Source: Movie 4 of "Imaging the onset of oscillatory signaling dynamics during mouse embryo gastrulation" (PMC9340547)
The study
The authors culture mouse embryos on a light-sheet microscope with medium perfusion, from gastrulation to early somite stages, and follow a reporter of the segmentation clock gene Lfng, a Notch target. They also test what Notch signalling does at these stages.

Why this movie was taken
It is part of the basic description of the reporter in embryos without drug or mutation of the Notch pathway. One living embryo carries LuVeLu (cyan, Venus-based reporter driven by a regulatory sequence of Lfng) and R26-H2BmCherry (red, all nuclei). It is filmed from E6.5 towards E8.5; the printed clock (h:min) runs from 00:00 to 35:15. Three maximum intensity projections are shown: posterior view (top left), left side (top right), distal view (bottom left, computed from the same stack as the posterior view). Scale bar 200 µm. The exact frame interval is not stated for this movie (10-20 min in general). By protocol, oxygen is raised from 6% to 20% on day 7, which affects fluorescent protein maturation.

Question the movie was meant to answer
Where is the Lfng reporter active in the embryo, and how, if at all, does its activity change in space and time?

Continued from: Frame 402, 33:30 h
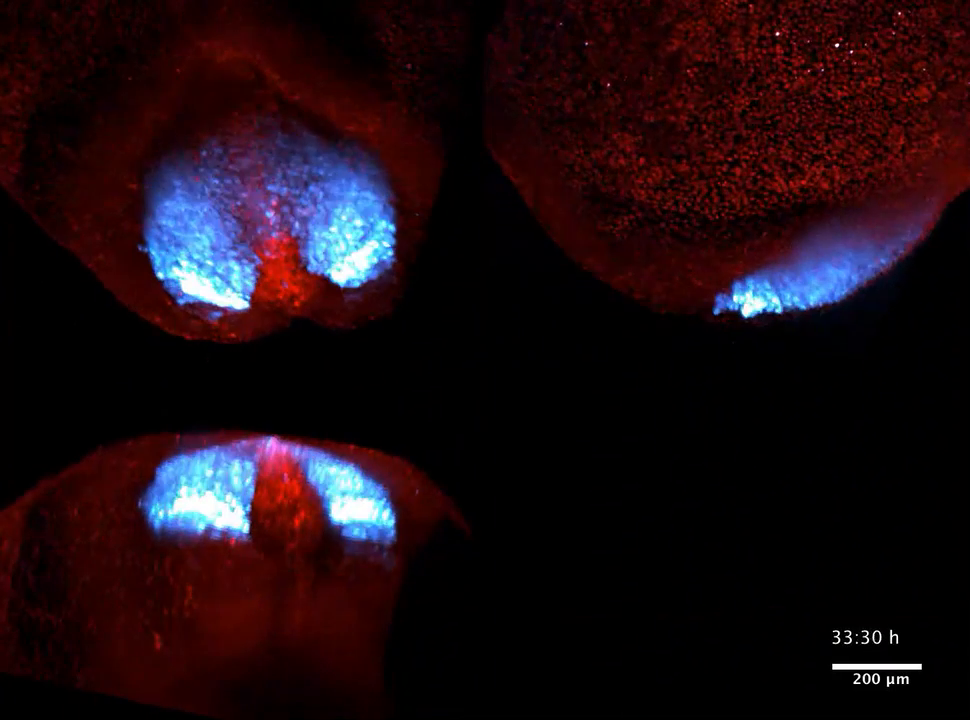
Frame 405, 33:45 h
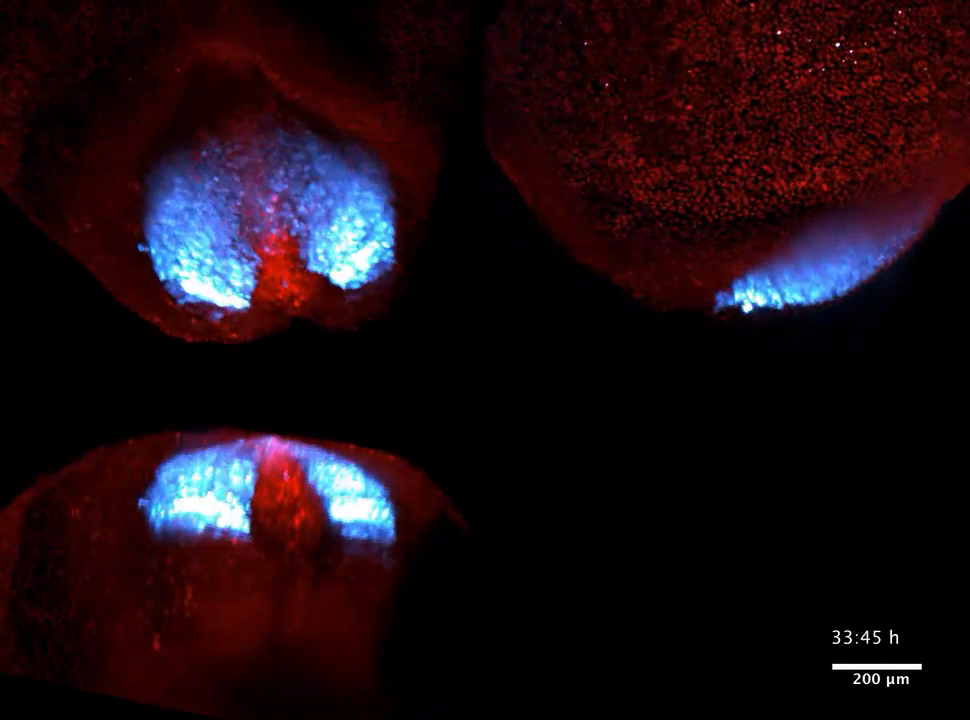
The presomitic mesoderm is handing over from one Lfng wave to the next: the old anterior band is shutting down while tissue just behind it comes up. In the left view, the saturated anterior cluster shrinks to a few bright cells as more posterior presomitic mesoderm brightens. In the posterior and distal views, the blocks fill in behind their bands and the contrast between band and block falls, especially on the side with the straighter band. Anterior cells are probably no longer replacing unstable Venus, while those behind have restarted transcription. In 15 minutes, with the domain's anterior limit in place, phase differences explain this better than cell movement.

The most proximal posterior cells hardly change and H2B-mCherry does not rise, so a uniform display change is unlikely, though focus or depth could contribute. The axial wedge stays LuVeLu-negative. This follows the narrow-band state at 33:30 and fits the roughly 3-hour spacing of the recent waves, but one interval cannot refine it.

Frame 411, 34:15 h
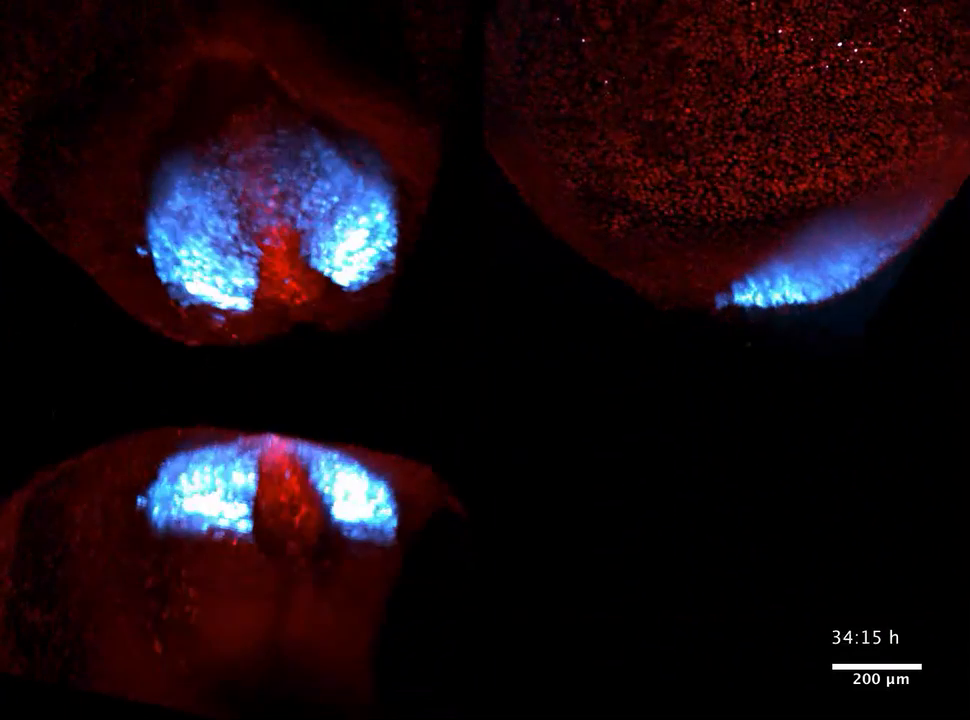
The presomitic mesoderm continues the handover, with the new Lfng wave now concentrating in the middle and anterior parts of each block as the previous band fades. In the left view, the small saturated anterior cluster has gone; cells there remain moderately bright beside a dim tip, and the tissue just behind them has caught up. On one side, the separate anterior band is replaced by a broad saturated patch. The other side keeps a thinner band of bright cells while those behind it brighten, so the two sides may be slightly out of phase. The proximal flanks hold their level. LuVeLu falls by about a fifth at the proximal posterior midline, while H2B-mCherry there falls only slightly, so streak-region cells may be losing reporter. Staggered transcription and rapid Venus loss probably explain the pattern better than cell movement.

A LuVeLu drop at 34:00, strongest on one side, affects H2B-mCherry too, so it is probably blocked light; uneven illumination could also exaggerate that side's rebound by 34:15. The axial wedge stays negative, and the domain's anterior limit barely changes.

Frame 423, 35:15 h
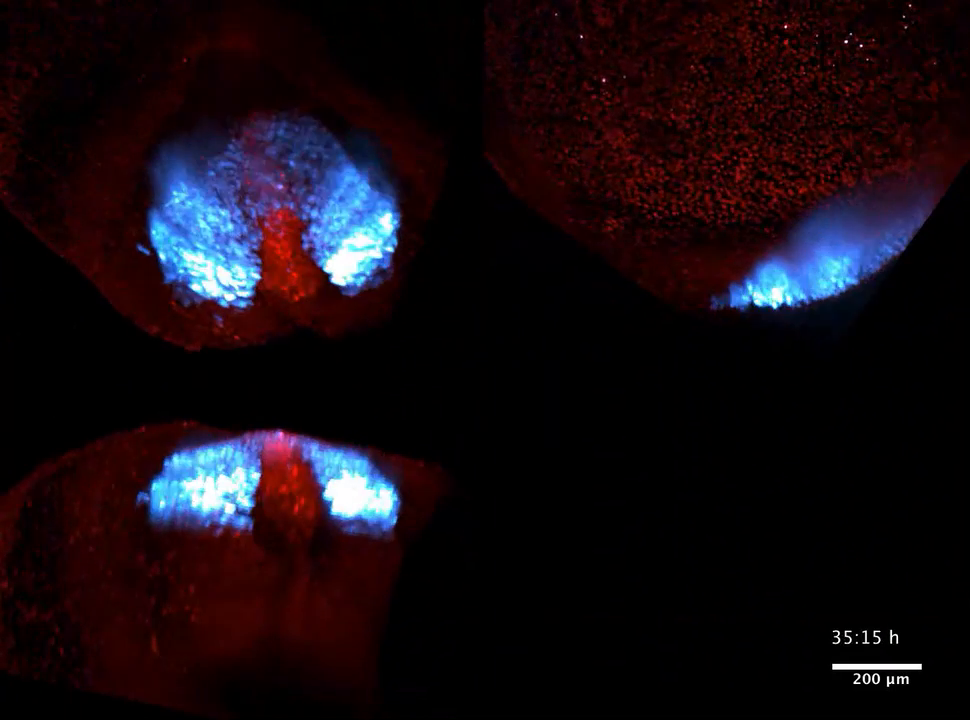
The presomitic mesoderm finishes the movie between Lfng phases: its most anterior cells lose the old wave while tissue behind them gains reporter. On the side with the straight anterior band, saturated cells persist until about 34:45, then the rim dims and breaks up by 35:15, while cells posterior and lateral to it brighten, most clearly at 35:00. The left view now shows two bright zones, one just behind the anterior edge and one farther posterior. The opposite block keeps a compact bright patch, with weaker posterior-medial tissue, so the sides may differ slightly in phase.

Staggered transcription with rapid Venus loss probably explains this opposed change. H2B-mCherry in the axial wedge falls by about a fifth over the same hour, however, so some of the anterior loss is optical. The wedge remains LuVeLu-negative. Over the whole movie, reporter activity narrows from broad mesodermal flanks to paired presomitic columns. After an early tissue-wide pulse, repeated rises and falls come about 2.3 to 2.5 hours apart until 25:00 and about 3 hours apart afterwards; the recording ends before this cycle closes.

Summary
The embryo forms mesoderm through the primitive streak, and part of that tissue cycles Lfng transcription; LuVeLu's unstable Venus lets falls as well as rises be seen. At 00:00, reporter-positive cells occupy posterior and lateral flanks, probably mesodermal wings, with neighbouring cells differing strongly in brightness. The domain expands and brightens into a tissue-wide pulse that peaks near 06:45, then fades, first at the posterior midline from 07:30 and more widely until about 12:00, with a faint pause near 10:00. An abrupt rebound from 12:15 to 13:00 combines a probable wave with a likely gain in Venus maturation after the oxygen increase. From 13:30 to 15:30, anterior signal narrows into bands while a new rise starts posteriorly, the first clear travelling phase. Waves then recur about every 2.3 to 2.5 hours until 25:00 and about every 3 hours afterwards, probably through staggered transcription and rapid Venus loss. Meanwhile lateral and anterior cells lose LuVeLu, confining it to paraxial columns by 23:45. Weak anterior stripes appear near 29:00, then fade as the domain retreats posteriorly and the negative axial wedge lengthens. The embryo ends at 35:15 between two waves.

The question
The movie answers the question largely. It shows clearly where reporter activity lies: broad posterior-lateral flanks (00:00, 06:45), concentration beside the negative axial strip (20:00), then paired, probably presomitic, columns (33:30, 35:15). It also shows that activity changes dynamically: one early pulse with regional loss (06:45 to 12:00), opposed anterior and posterior changes (13:30 to 15:30), and repeated posterior peaks (near 15:45, 18:00, 20:15, 22:30, 25:15 and 28:15). Saturation inside the blocks limits the timing of anterior peaks. Brief dips at 03:30, 13:15 and 34:00 affect H2B-mCherry too and are optical. The 12:15 rebound spares H2B-mCherry and is far stronger than in other LuVeLu embryos of this study, so its size should not be read as Notch activity; oxygen cannot explain the later opposed changes. Tissue layer, single-cell oscillation and Notch dependence remain unresolved here.

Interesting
First, a pulse seems to give way to oscillation: after the high at 06:45, a faint rise near 10:00 precedes highs near 13:00 and 15:45. Another LuVeLu embryo of the study follows a similar order, with a faint shoulder about four hours after its pulse and then waves every 2 to 3 hours. The later stretch to about 3 hours was not seen there, and could be a real slowing or a culture effect. Confidence is moderate for the order, low for the slowing; track unsaturated single cells under constant oxygen.

Second, neighbouring cells look mosaic at 00:00 but form coherent bands later (33:30). Cells may become synchronised, perhaps through Notch coupling, or may start with different reporter levels. Confidence is moderate for the pattern, low for the cause; measure neighbour phase correlation with and without a γ-secretase inhibitor.

Third, the left and right columns differ late: at 35:15 one keeps a compact bright patch while the other's anterior rim has broken up. This could be a small phase offset, but tilt and uneven illumination could mimic it. Confidence is low; image from both sides, normalise to H2B-mCherry, and compare many embryos.

